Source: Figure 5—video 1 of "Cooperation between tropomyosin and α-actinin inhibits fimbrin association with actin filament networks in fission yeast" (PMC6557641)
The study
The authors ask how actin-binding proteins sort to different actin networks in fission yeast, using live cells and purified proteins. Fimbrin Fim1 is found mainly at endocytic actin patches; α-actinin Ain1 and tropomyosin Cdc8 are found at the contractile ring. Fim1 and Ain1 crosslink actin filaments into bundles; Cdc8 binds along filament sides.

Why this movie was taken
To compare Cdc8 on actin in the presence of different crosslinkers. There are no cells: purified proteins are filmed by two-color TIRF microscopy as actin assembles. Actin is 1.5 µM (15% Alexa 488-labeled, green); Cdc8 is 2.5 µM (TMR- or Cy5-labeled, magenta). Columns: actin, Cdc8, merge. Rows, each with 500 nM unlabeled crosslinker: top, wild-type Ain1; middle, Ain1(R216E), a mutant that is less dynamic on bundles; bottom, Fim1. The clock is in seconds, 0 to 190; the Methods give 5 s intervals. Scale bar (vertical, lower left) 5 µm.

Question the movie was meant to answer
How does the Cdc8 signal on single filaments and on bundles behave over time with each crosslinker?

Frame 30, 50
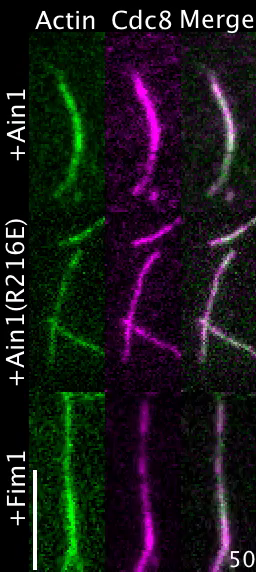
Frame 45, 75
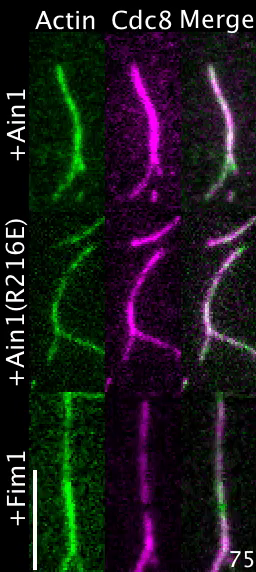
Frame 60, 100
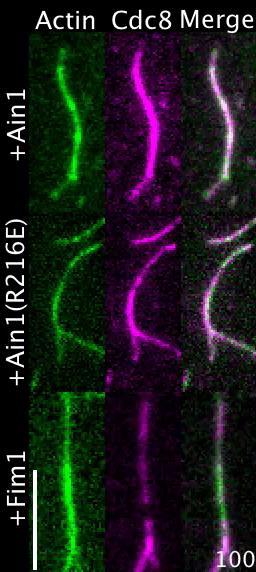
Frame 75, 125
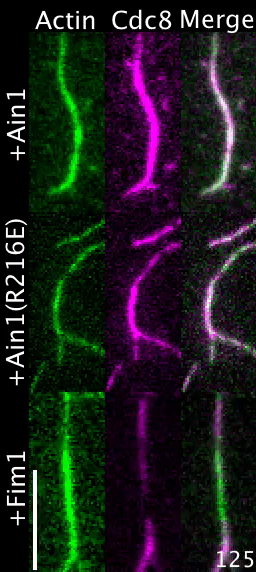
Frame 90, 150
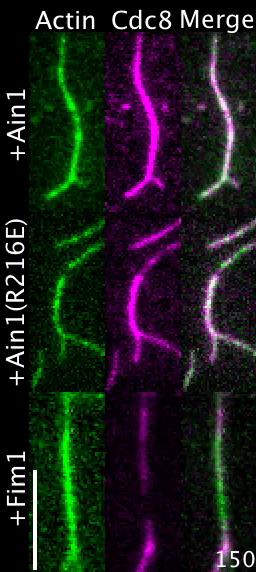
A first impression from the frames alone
Time since bundling does not predict Cdc8 loss: the fork side resists for over 150 s while the far end dims within tens of seconds. Frames: the fork side closes by about 35 s yet keeps the strongest Cdc8 at 190 s, although it dims. The far stretch is bundled only at about 165-175 s and its Cdc8 is already clearly weaker by 190 s. The fork side began with much denser Cdc8 on the shorter filament. Inference: initial cable density or continuity, not only Fim1 exposure, may set resistance. Established knowledge: Cdc8 binds cooperatively end to end, so dense continuous cables should have fewer vulnerable ends. The fork may also be protected by incomplete crosslinking or by supply from the unbundled arms.

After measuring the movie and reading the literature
Tropomyosin survives longest at the open bundle fork
In the one fimbrin bundle filmed, how long a stretch had been zipped did not predict how fast it lost tropomyosin; the bright patch left at the end touches a fork that never closed, and most of the supposedly resistant side next to it had lost most of its tropomyosin.

Two limits come first. This is one bundle with one fork, and Fim1 is unlabelled, so no cause can be tested; the only other Fim1-Cdc8 movie opened has almost no bound Cdc8.

Tropomyosin Cdc8 coats actin filaments, and fimbrin Fim1 removes it as it zips filaments together. The first reader saw that an early-zipped stretch by the fork stays bright while the last-zipped stretch dims, and suggested that dense Cdc8 cables resist removal.

The headline holds: time since zipping is a poor guide. Rows zipped at 20 s and at 75-80 s lose half their Cdc8 at the same moment, 115-130 s. Ninety seconds after zipping, rows 78-88 keep 0.91-1.02 and rows 118-128 only 0.14-0.33.

The contrast used to argue it is weaker. The fork did not close; it slid to the edge of the movie crop. Figure 5C, in a taller crop, shows it open in all four later panels, with a bright Cdc8 arm. Only about the last half micrometre keeps most of its Cdc8. Rows just above end at 0.18-0.30, so most of the fork side was lost slowly, not spared. The far end does dim in the last three frames, from about 1196 to 830, but neighbouring rows without clear bundling also read low then, so bundling may not be the cause.

Cdc8 is first lost at a gap about 2.5 µm above the fork, half gone by 65 s. Below it, loss comes later with distance (rho 0.85-0.91, 10 positions), but this comes mostly from the gap and the fork: rows 133-153 show no trend, and above the gap loss jumps rather than creeps. I therefore claim local, gap-initiated loss, not a steady front.

Density remains undecided. Across the bundle it does not predict survival (rho -0.01 and 0.05), and dense rows at the gap emptied while sparser rows persisted. Yet among 12 positions zipped together it does track survival (0.59; 0.49 without the fork), and it is collinear with distance from the gap (0.83). Weak crosslinking at the open fork, or light and Cdc8 from the adjoining arm, would explain the last bright patch equally well.

Bleaching is too small for the main pattern, about 16% per 100 s at most, and Cdc8 rises in both Ain1 rows.

The core is known: Christensen et al. 2017 reported Cdc8 stripped cooperatively from initial dissociation points in Fim1 bundles, displaced only 'to some extent'. What is left is why some stretches resist. Many bundles with labelled Fim1 would be needed.

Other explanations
1. Initial Cdc8 density sets resistance. FOR: among 12 same-age positions density tracks the fraction kept, rho 0.59 (0.49 in 10 without the fork) and loss time 0.43 (0.23). AGAINST: across the bundle it does not (+40 s: -0.01, 24 rows; +100 s: 0.05, 15 rows); dense rows 118-127 empty while sparser rows 78-93 keep most. Density and distance from the gap are collinear, so this movie cannot separate them. About 0.2 as the main cause. Cable continuity is not resolved here.
2. Incomplete crosslinking or less Fim1 at the open fork. FOR: survival is confined to the last half micrometre. AGAINST: no direct evidence; Fim1 unlabelled. About 0.5 as a contributor.
3. Light from, or supply by, the bright unbundled arm. FOR: arm bright in Figure 5C to 200 s, within a few rows. Not excluded. About 0.5 as a contributor.
4. Time since bundling alone. AGAINST: same-age positions (zipped at 15-25 s) are half-lost anywhere from 65 s to later than 190 s; positions zipped 55 s apart lose together. About 0.05.
5. Bleaching, focus or display scaling. About 0.03 for the gap pattern (structured loss, flat background). About 0.35 that the far-end drop in the last 3 frames is at least partly not due to bundling.

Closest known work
PMC5404920 (Christensen 2017), passages opened, figures not viewable. Same: 2.5 µM Cdc8 with labelled Fim1 (250 nM); Cdc8 removed cooperatively at bundles, 'stripped' from initial dissociation points, displaced 'to some extent' from every Fim1 bundle. Left as new: only the position-by-position detail (stretches that resist, persistence at an open fork), in one bundle.
PMC6557641 (source), opened: same bundle pictured, same cooperative statement.
PMC6287813 (Tpm1.1 binding and release on single filaments) and PMC10949937 (fascin bundles and cofilin clusters): abstracts only in searches; different proteins, no fimbrin.

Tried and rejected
A steady stripping front: weakened by my own test, since the middle rows show no trend and the upward side jumps. Rejection of density: withdrawn, because density tracks survival among same-age positions and is collinear with distance. Arm-width search for the fork inside the crop: no split seen after about 45 s to row 167, which counts against a fork well inside the crop; placement rests on scaling from Figure 5C. Tip of the free filament as landmark: it moves between channels. Crossing filament as bleaching control: too dim. Fig. 8 movie: no Cdc8 loading.

